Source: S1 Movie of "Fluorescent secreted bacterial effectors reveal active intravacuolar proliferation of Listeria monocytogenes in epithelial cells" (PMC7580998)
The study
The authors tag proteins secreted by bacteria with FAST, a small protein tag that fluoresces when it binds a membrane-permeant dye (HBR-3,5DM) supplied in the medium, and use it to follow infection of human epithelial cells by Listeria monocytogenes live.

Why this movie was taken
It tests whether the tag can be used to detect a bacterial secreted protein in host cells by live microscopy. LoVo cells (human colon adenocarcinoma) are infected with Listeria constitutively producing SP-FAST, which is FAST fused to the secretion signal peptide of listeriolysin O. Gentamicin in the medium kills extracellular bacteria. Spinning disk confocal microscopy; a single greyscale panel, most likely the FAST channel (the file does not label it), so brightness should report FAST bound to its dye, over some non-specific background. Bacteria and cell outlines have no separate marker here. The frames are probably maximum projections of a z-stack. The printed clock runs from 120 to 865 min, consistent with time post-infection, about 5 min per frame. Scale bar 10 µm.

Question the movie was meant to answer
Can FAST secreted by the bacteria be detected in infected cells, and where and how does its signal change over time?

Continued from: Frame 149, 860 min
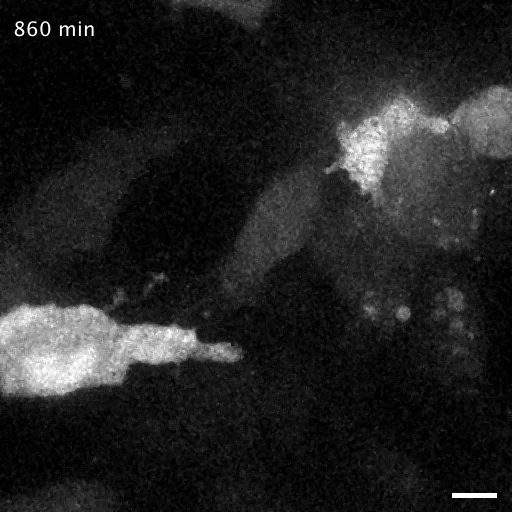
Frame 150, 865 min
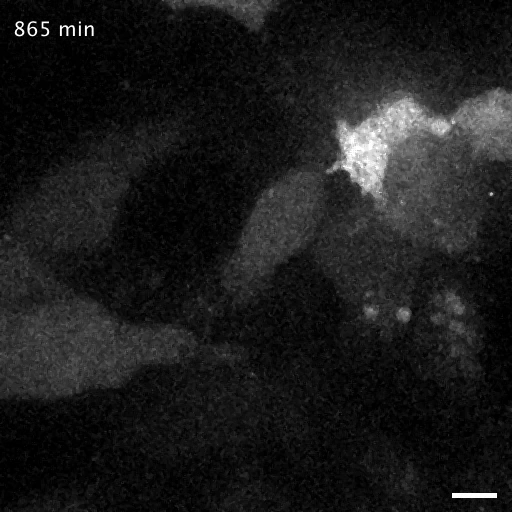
The left cell becomes the eighth host cell to lose most of its secreted FAST, most likely because its plasma membrane has just failed. It was still bright at 860 min, and within 5 min it falls to a dim, even glow, less than a third as bright, without the slow dimming some others showed. Its area hardly changes and its tapering process is still recognisable, so leakage explains the loss better than dilution by swelling or detachment. The bright lower patch goes too, so it was probably soluble FAST in a thicker region rather than FAST held on bacteria. The rounding and plateau at 860 min now look like the last stage before failure. The beaded strands beside it also vanish, as expected if they shared its cytoplasm.

The upper cell brightens slightly more, which further weakens its holes as a warning of lysis. The far upper-right cell holds its signal and rounded shape, with no sign of a leak, and several dimmer cells still hold FAST.

Overall, infected cells fill with FAST asynchronously over hours; eight have then emptied, most of their loss falling within minutes.

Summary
*Listeria* inside LoVo cells export SP-FAST through their Sec channel; outside the bacterium it should refold, bind dye and fluoresce in the host cell. No cell brightens clearly before about 430 min, probably because bacteria are few and their FAST is diluted. A spindle-shaped cell then rises slowly, is faintly recognisable by 500 min and clear by 595 min. Other cells follow at different times and rates, probably reflecting unequal bacterial loads. The smooth filling, reaching into thin processes, fits soluble FAST in the cytosol. Many filling cells contract and leave tethers, which can raise their brightness without new FAST.

Eight cells then stop gaining signal, dim and often round up, over 5 to 25 min, with a large share often lost in one 5-min step, probably as their plasma membranes fail. Two empty by 690 min, then others by 780, 805, 845, 855 and 860 min; an eighth loses most of its signal at 865 min. Meanwhile new cells keep filling, and the upper cell remains bright to the end.

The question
Partly. A FAST-dependent signal is probably detectable: whole cells rise well above background from about 500-595 min (compare 120 with 595, 770 and 825 min). The signal is diffuse and cell-wide, builds over tens of minutes to hours, and disappears abruptly cell by cell (the elongated cell at 770 min is gone by 805 min; the bottom cell at 825 min is gone by 845 min). That fits secreted protein accumulating in the cytosol, then leaking out.

The movie alone cannot prove the source. It shows no uninfected cells, untagged bacteria or dye-free control, and no marker for bacteria, vacuoles or membranes. Another movie of the study shows FAST-free bacteria in LoVo cells: specks appear in the FAST channel, like the early spots here, but it ends near 3 h and so cannot rule on the late filling. Autofluorescence, dye uptake by stressed cells and contraction remain possible contributors, and no vacuolar stage was resolved.

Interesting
1. Loss has different speeds: the lower-right cell dims from 760 min while its area grows only about 15%, then empties by 780 min; the left cell loses over two-thirds within 5 min at unchanged area. This could mean small membrane pores followed by rupture in some cells. In infected macrophages, listeriolysin damage can let small molecules through without releasing large proteins (PMC3395620). Moderately sure. Test with propidium iodide and a large cytosolic marker, and inhibitors of pyroptosis or necroptosis.

2. FAST brightness does not predict death. Cells fail at peak brightness differing more than twofold (the right-hand spindle at 845 min is dim beside the upper cell), while the upper cell is brightest at 865 min yet survives. From 740 to 860 min its area shrinks to about a third while its summed signal barely changes, so contraction probably explains most of its brightening. Cells may also differ in tolerance or membrane repair. The pattern is clear, its cause uncertain. Test with labelled bacteria and an inert volume marker.

3. Round spots about 2-3 µm wide remain where cells emptied (865 min). They may be sealed blebs, vesicles or bacteria retaining FAST. Low confidence. Test with bacterial, membrane and lysosome markers, and dye washout.

